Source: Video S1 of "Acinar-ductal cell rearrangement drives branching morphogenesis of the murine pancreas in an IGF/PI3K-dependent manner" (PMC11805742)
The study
The authors culture pancreatic buds from mouse embryos and use live imaging, drugs and genetics to ask how ductal and acinar progenitor cells behave while the pancreas forms its branches.

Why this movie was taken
It is part of the basic description of ductal cell behaviour, with no inhibitor or activator described. A Krt19-CreERT; R26mTmG explant was collected at E12.5 and given 4-hydroxytamoxifen for 48 h before imaging. Recombined ductal cells, a sparse mosaic, carry membrane GFP (green); unrecombined epithelial cells carry membrane Tomato (red). Confocal, 10x water objective. The methods give stacks of 4 to 6 slices, 8 µm apart, every 10 min for 10-12 h overnight; the exact span of this movie is not stated, and the file has more frames than that would give, so frames may not match single time points. White arrows and a white line are added by the authors; the line marks the basal side of acinar cells, where the basement membrane lies (not itself labelled). No clock or scale bar is visible in the frames checked.

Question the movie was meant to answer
How do individual ductal cells behave over time relative to neighbouring epithelial cells and the basal edge of the tissue?

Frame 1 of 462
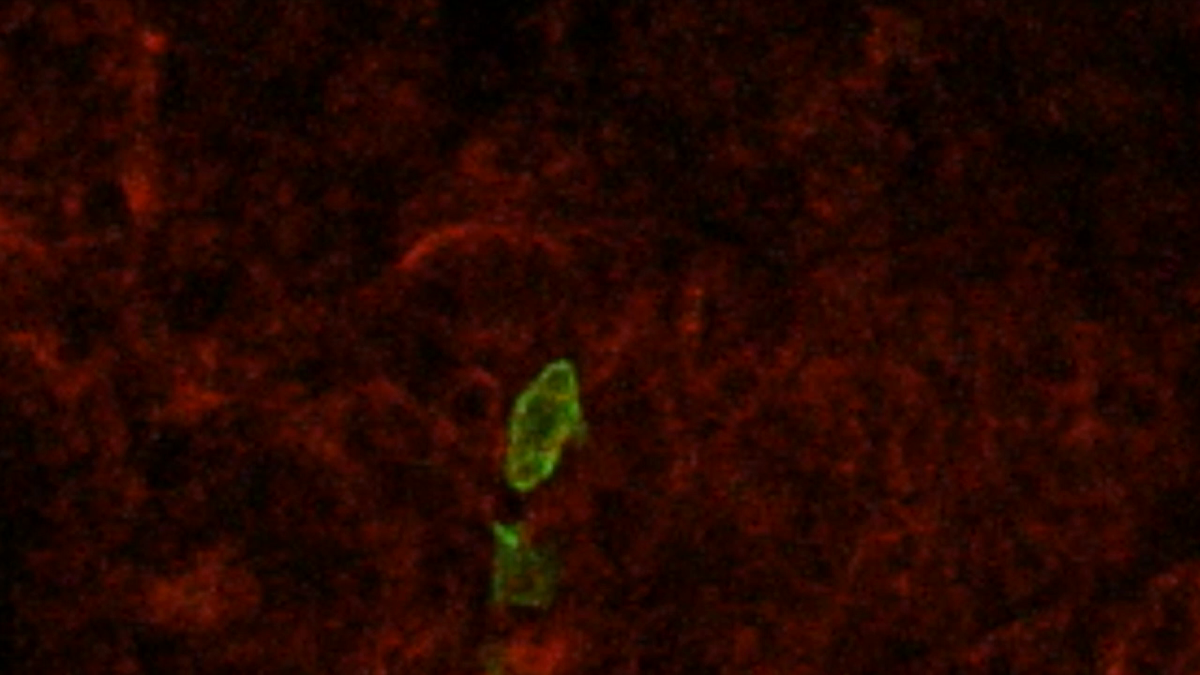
The developing pancreas is a branching epithelium: acinar progenitors gather at the tips, while ductal progenitors line the trunks that become ducts and also give rise to endocrine cells. Epithelial cells normally face a lumen apically and rest basally on a basement membrane, with mesenchyme beyond. As branches form, cells must divide, exchange neighbours and distribute themselves without breaking the tissue. The experiment follows single ductal cells to ask whether they hold their place or move among their neighbours, and how they relate to the acinar basal edge.

Cre active in Krt19-expressing cells switches membrane Tomato to membrane GFP permanently, so GFP reports a cell's Krt19 history rather than its present fate. Sparse recombination lets single outlines stand out. Here one GFP-positive cell is elongated, with a smooth, closed membrane and no obvious long protrusion; a fainter, more angular one lies just beyond one end, probably partly outside the optical plane. The dark gap between them leaves open whether they touch or are sisters. Around them, Tomato-positive membranes form a dense, poorly resolved tissue, and a brighter arc nearby may be the margin of an epithelial cluster. The basal side is not yet marked, and one frame cannot show whether the elongated cell is migrating or simply packed that way.

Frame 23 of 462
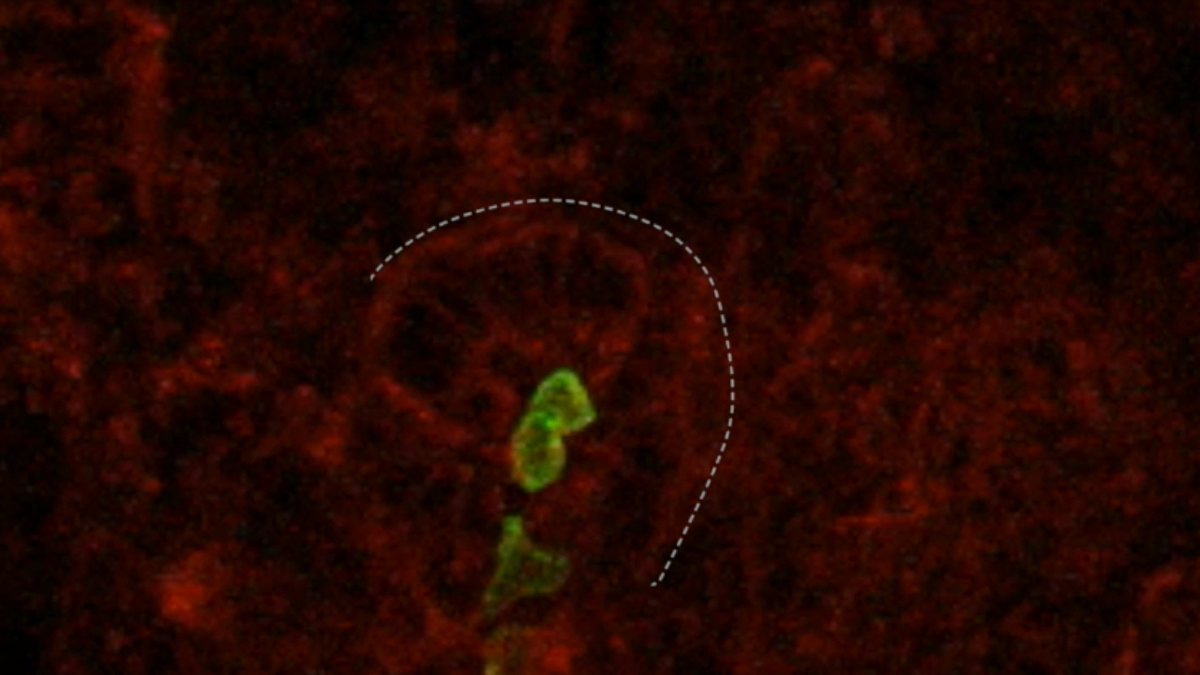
The GFP-positive ductal cell has probably divided. It first becomes slightly shorter and smoother, then between two successive images gives way to two smaller lobes that together fill almost exactly the same area, separated by a strong GFP seam where two membranes would press together. Shortening, then a new shared membrane within an unchanged footprint, fits cytokinesis. The Tomato-positive tissue changes no more here than between other successive images, so an abrupt focal jump is not indicated. A second cell could still have lain beneath the first, and no chromosomes are labelled.

The line now shows the setting: acinar cells form a cap, with membranes running inward from the basal edge, and the GFP-positive pair sits inside it. A curved Tomato-positive membrane also runs down the cap's flank to the front lobe, well inside the drawn line. The pair may lie near the lumen, where many epithelia divide, but no lumen is resolved.

The fainter ductal cell behind them changes from a block into a tapered shape pointing toward the pair, so its outline is being remodelled, although it has barely advanced.

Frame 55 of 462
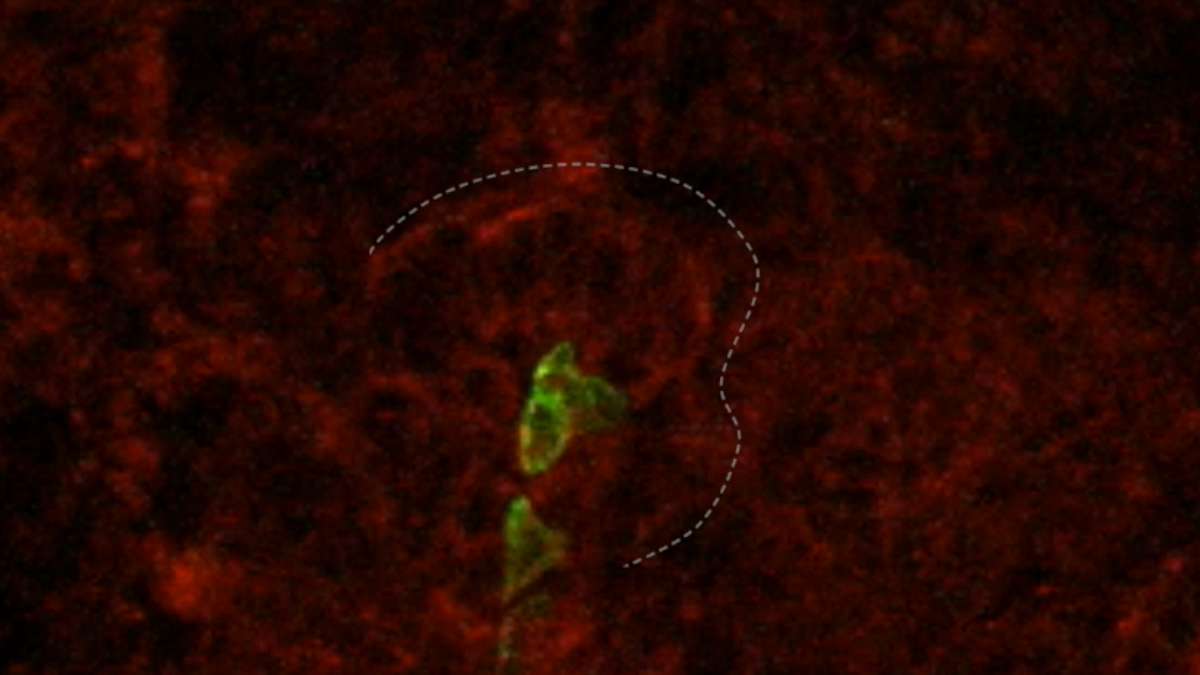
The GFP-positive ductal cells are remodelling their outlines, probably respreading among their neighbours if they did just divide. The two compact lobes become an angular group: an oval body remains at the rear, a narrow point reaches toward the acinar cap, and a fainter lobe extends sideways. Actin-driven protrusion is a likely cause, although squeezing by neighbours or cell parts entering the focal plane could look similar. How the three parts divide between two cells is unclear. The rear body and the ductal cell behind it shift forward together only slightly, so this is more shape change than migration.

The acinar epithelium now shows an indented flank, where a Tomato-positive boundary curves inward and ends at the tip of the side lobe. This may be an early cleft subdividing the tip, or a different plane through a folded surface. The lobe therefore touches the inner end of that boundary, yet the basal edge as drawn lies about half a ductal cell length farther out, so basal contact depends on which of the two is the true edge. The line's final outward jump is a redrawn annotation, since the tissue beneath is unchanged.

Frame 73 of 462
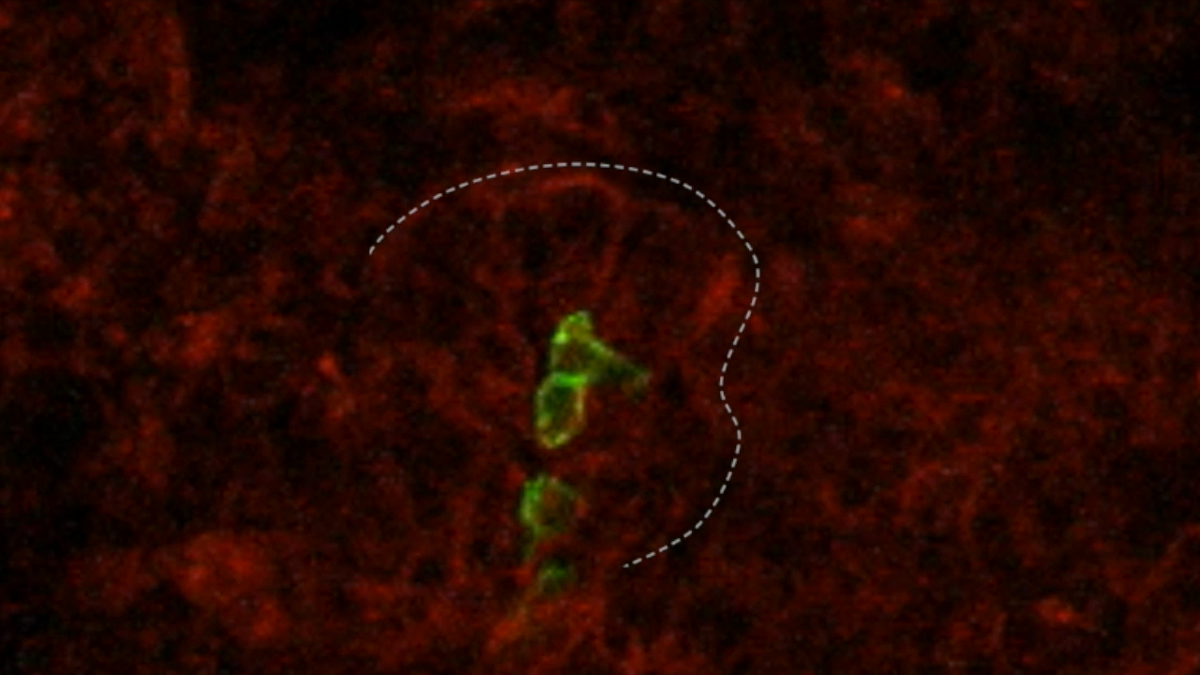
The GFP-positive group now reads more clearly as two ductal cells pressed together: a strong GFP seam closes off the oval rear cell from a front cell with two points, one toward the acinar cap and one toward the indented flank. This clarifies the earlier ambiguity over the three parts and fits daughters still in contact, though it does not prove a division. The front cell's side lobe narrows and lengthens into a taper, probably an actin-driven protrusion wedging between neighbours. It still ends short of the drawn basal edge.

Both cells and the trailing one appear to advance, but Tomato-positive tissue across the whole field shifts by the same amount in the same direction. The movement is therefore drift of the explant rather than migration through the tissue, and it needs no local expansion of the tip. Measured against the surrounding tissue, the pair stays where it was.

The trailing cell loses its taper and becomes compact, with a separate GFP-positive piece behind it. This may be retraction, rounding or a change of plane.

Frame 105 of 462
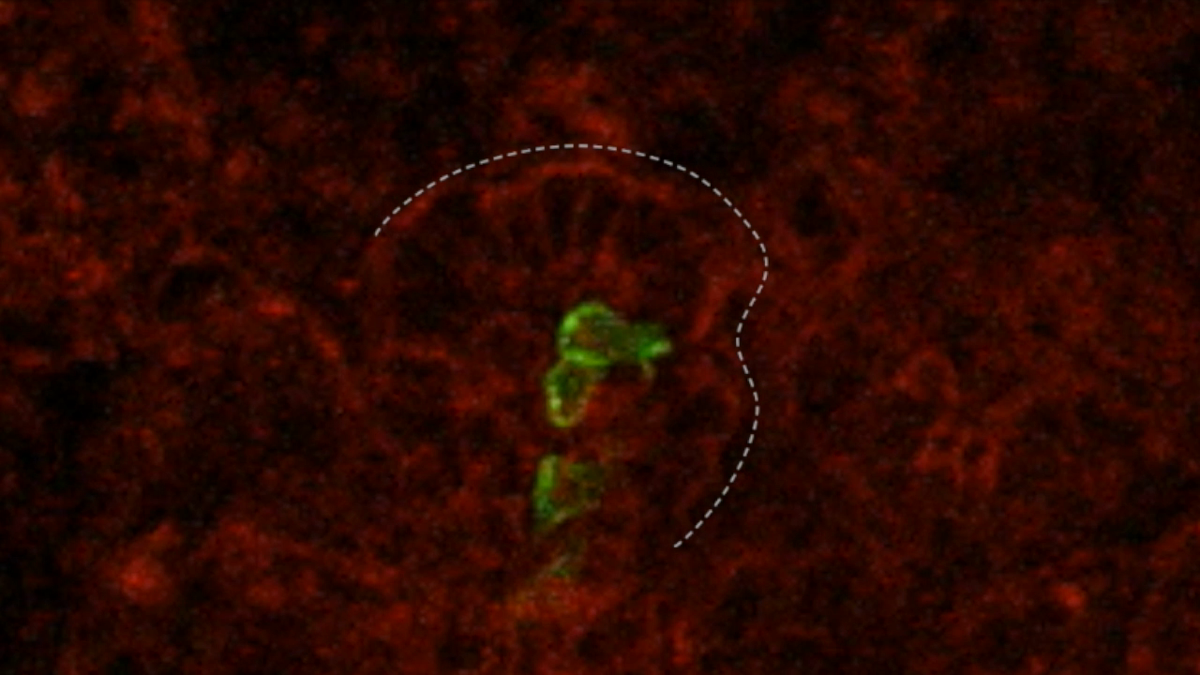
The front ductal cell is shifting its bulk sideways, toward the indented flank of the acinar tip. Its point toward the cap has rounded off, and the thin side taper has become a broad, blunt arm with small prongs at its end. This fits a protrusion that has gained a hold and is now being filled by the cell body, probably through actin and myosin. The flank's edge has moved outward too, so the cell has gained little on it, and Tomato-positive membrane still separates them.

The rear cell keeps its contact but looks smaller, perhaps because it is leaving the focal plane. The trailing cell turns angular again, so its compact shape was temporary.

The acinar cells now resolve as tall wedges, their side membranes fanning inward from the basal edge toward the front cell. It therefore probably lies near their apical ends, supporting the earlier guess of a position near the lumen, though the sharper view may partly reflect a change of plane.

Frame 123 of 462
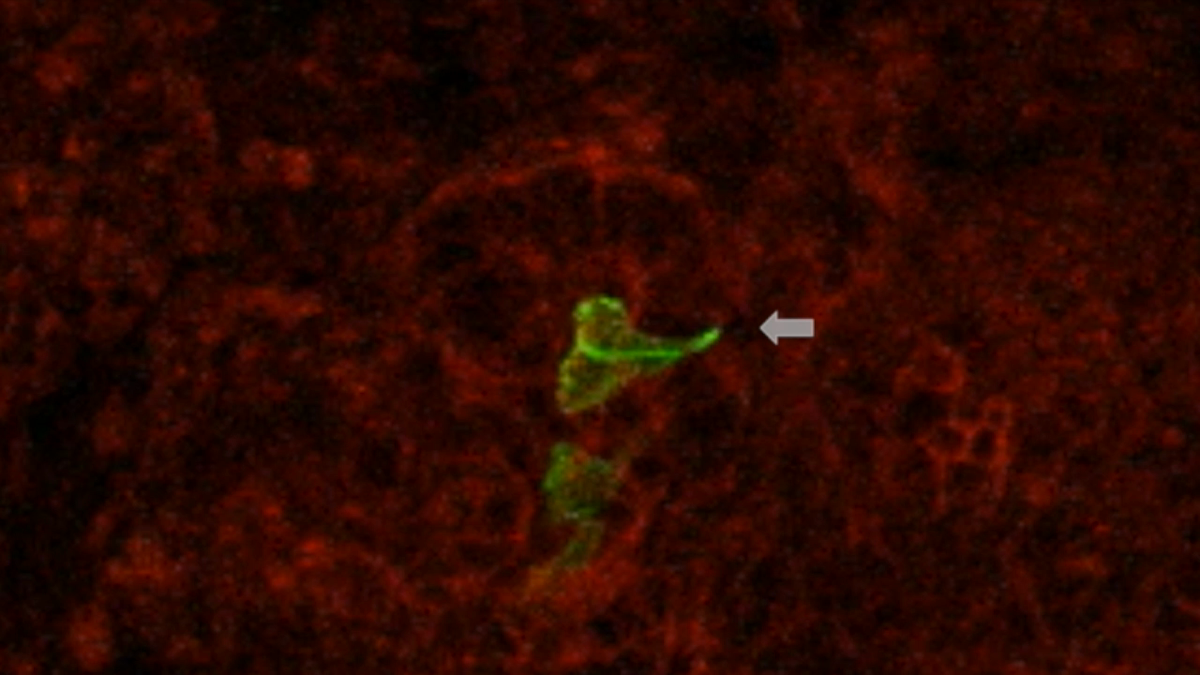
The ductal pair now sends a long, thin process toward the indented flank of the acinar tip, probably wedging between Tomato-positive cells to reach the basement membrane. The broad arm first narrows into a taper, then lengthens into a slender process with an upturned tip. Against the drifting tissue the tip gains about a third of a ductal cell length, so this is real extension. It ends just short of where the flank's basal edge was last marked. The line then gives way to an arrow that the authors aim at the tip, so they single out this reach. Basal contact is plausible but unproven, since no basement membrane is labelled.

The rear cell has spread into a triangle along the underside of the process, so its earlier shrinkage was temporary. The bright GFP seam now runs along the process, as expected for two pressed membranes, so both cells may contribute to it. The front body becomes a narrow knob but stays behind, so my idea that it was filling the arm does not hold.

In the kidney's ureteric bud, one daughter of most mitoses moves through the lumen to a site one to three cells away while the other stays [PMC4760680]. These probable daughters have instead stayed together so far.

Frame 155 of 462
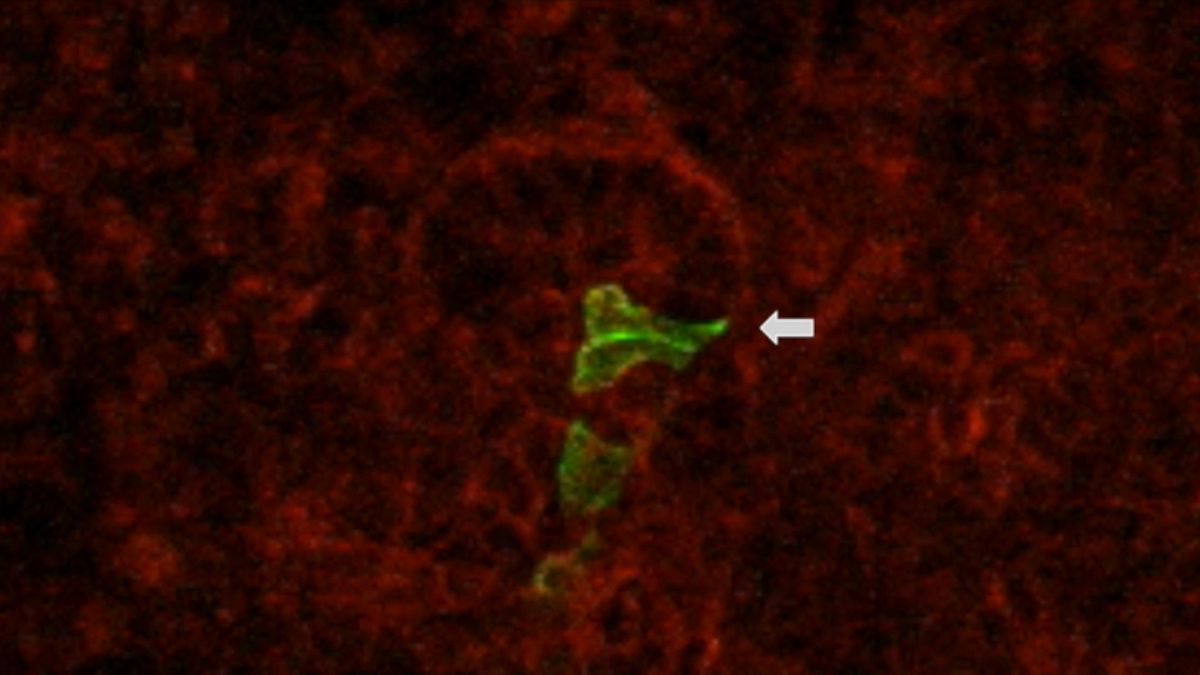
Both ductal cells now appear to extend toward the acinar flank, side by side, which supports my guess that they share the process. The slender process has filled out into a broad wedge with a fine upper tip and a blunter lower corner. The GFP seam runs between them, so the lower cell probably advanced along its partner, keeping contact.

The tip moves only as far as the whole tissue drifts, so it holds its place among its neighbours, while the cell bodies gain slightly on it. That is expected if the tip has gripped something and actomyosin is drawing the bodies in, though neither force nor adhesion is reported here. The authors' arrow stays on the tip. Tomato-positive acinar membrane now traces the flank's basal edge more clearly, curving down to just beyond the tip. Basal contact looks more likely, but no basement membrane label confirms it. That edge is smoothly convex, which weakens my earlier idea of a cleft there.

The trailing cell has re-formed a taper toward the pair and moved up slightly with them. The later stillness is probably a held image, so it says nothing about pausing.

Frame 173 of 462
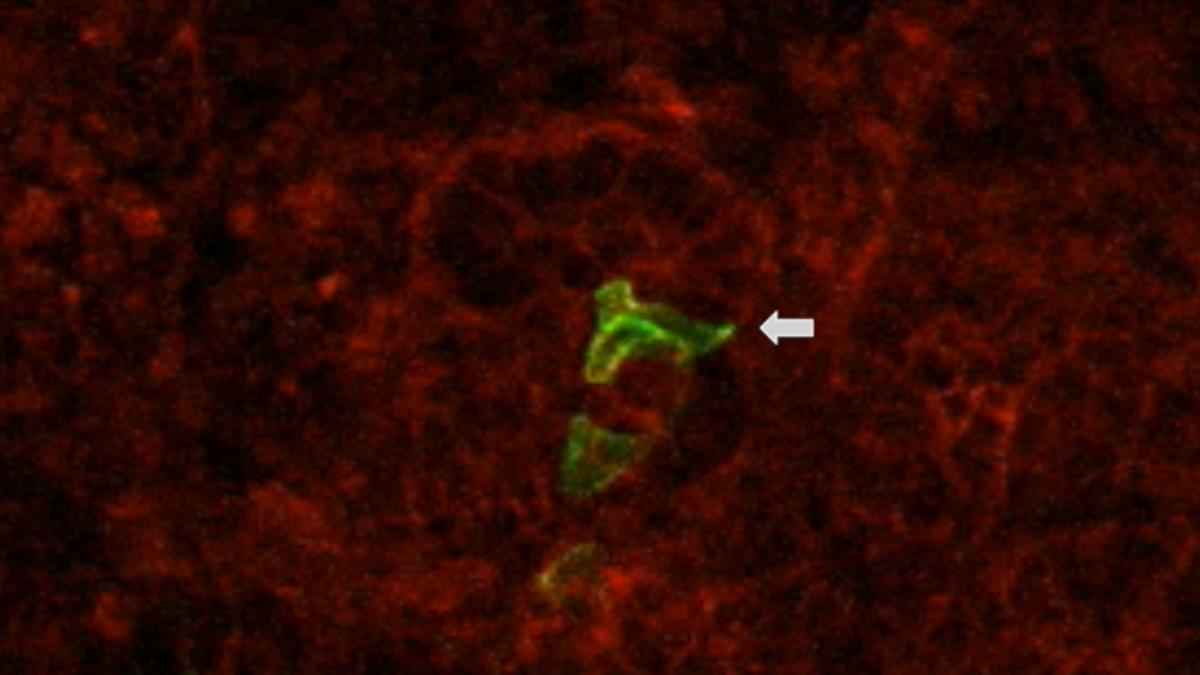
The ductal pair keeps its reach toward the acinar flank but shares it differently. Its two points first merge into one, with the GFP seam running almost to the tip. The seam then arches and bends down to the underside, short of the end. The front cell now seems to fill the outer arm alone, while its partner narrows into a curved strip, so my idea that both extend to the tip holds only for a while. The partner may be withdrawing or slipping out of the focal plane.

The tip moves little through this reshaping, which still suggests anchorage. The Tomato-positive flank is less distinct, so basal contact remains unproven.

A rounded Tomato-positive cell now fits into the pair's concave underside, and the trailing ductal cell widens beneath it. Its bulk may be bending the partner, or the ductal cells may be moulding around it. Faint GFP along its far side hints at a thin process linking the pair and the trailing cell.

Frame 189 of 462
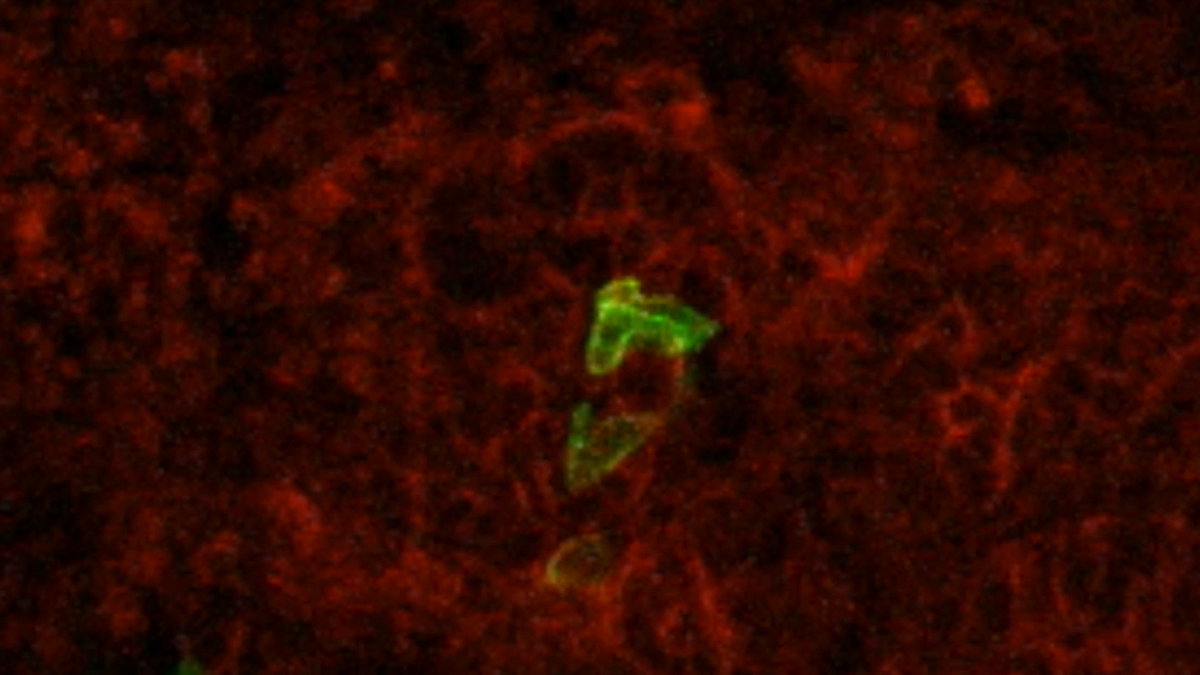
The ductal pair shortens and thickens its reach toward the acinar flank. From one image to the next the fine tip draws back by about a sixth of a ductal cell length and becomes a blunt wedge, while the cell bodies stay nearly in place. Until then the tip had kept its position among the drifting tissue for five successive images, roughly 40-50 min if they are 10 min apart, while the rear of the pair crept forward. Hold followed by withdrawal fits a temporary grip that is released, and argues against lasting basal attachment. It does not exclude contact during the hold. Partial retraction by actomyosin is possible; the fine end may instead have left the plane.

The lower partner is broad again and the GFP seam runs toward the tip, so its thin curved form was temporary, whether it had withdrawn or left the plane. The two cells seem to trade space along a contact they keep.

GFP is clearer along the far side of the rounded Tomato-positive cell, between the pair and the trailing ductal cell, whose own outline is now pointed. This strengthens the case for a thin process wrapping that neighbour, though its owner is unclear.

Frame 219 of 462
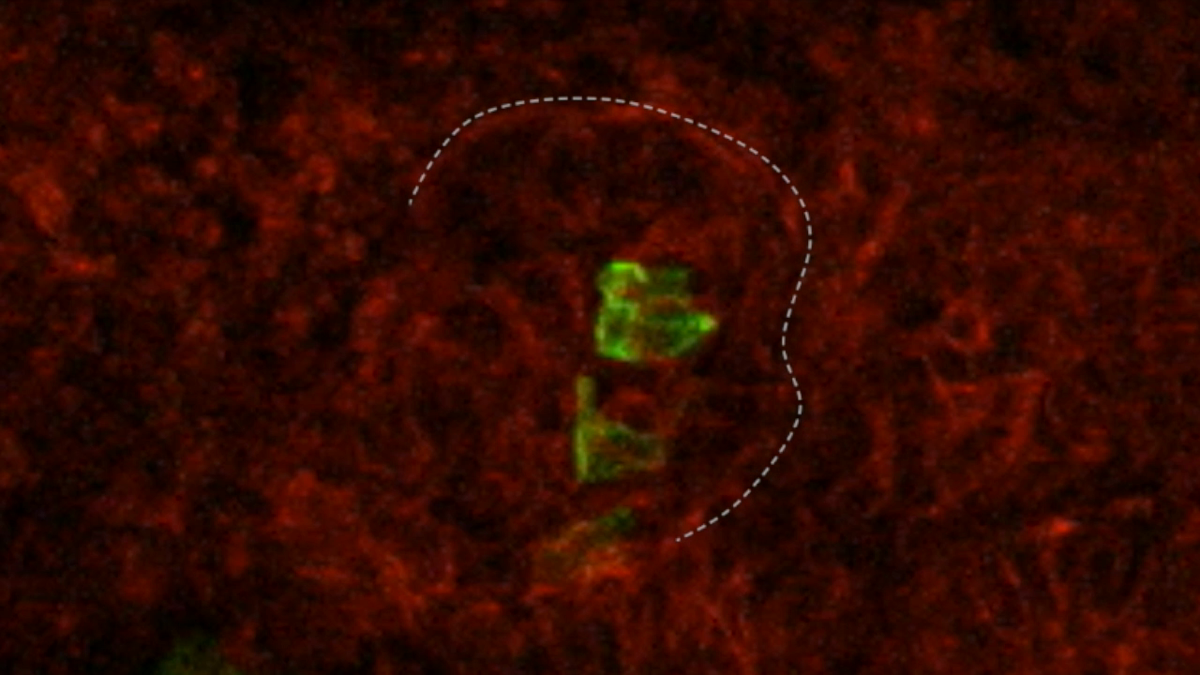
The ductal pair keeps pointing toward the acinar flank but withdraws further and packs into a more compact block. The wedge first ends in a bright, blunt knob, the retracted end of the former process; the concave underside then fills in, giving a triangle and finally a squarer group with a fainter second lobe angled toward the cap. Extra GFP seams inside it could mean folded or overlapping membranes, or another division; no rounding is seen to favour the latter.

The tip barely moves in the field while the tissue drifts onward, so it falls behind its neighbours. The redrawn line places the basal edge about half a ductal cell length beyond it, with Tomato-positive tissue between. The tip is therefore not at the marked edge now. Because it withdrew first, this gap says little about whether the longer process had touched the edge. The line also dips inward opposite the tip, reviving the possible cleft.

The trailing ductal cell becomes L-shaped, raising a thin process toward the pair. A rounded Tomato-positive cell, probably the one earlier under the pair, now sits in its crook. The GFP around that cell's far side has faded, so the wrapping process was either temporary or has left focus.

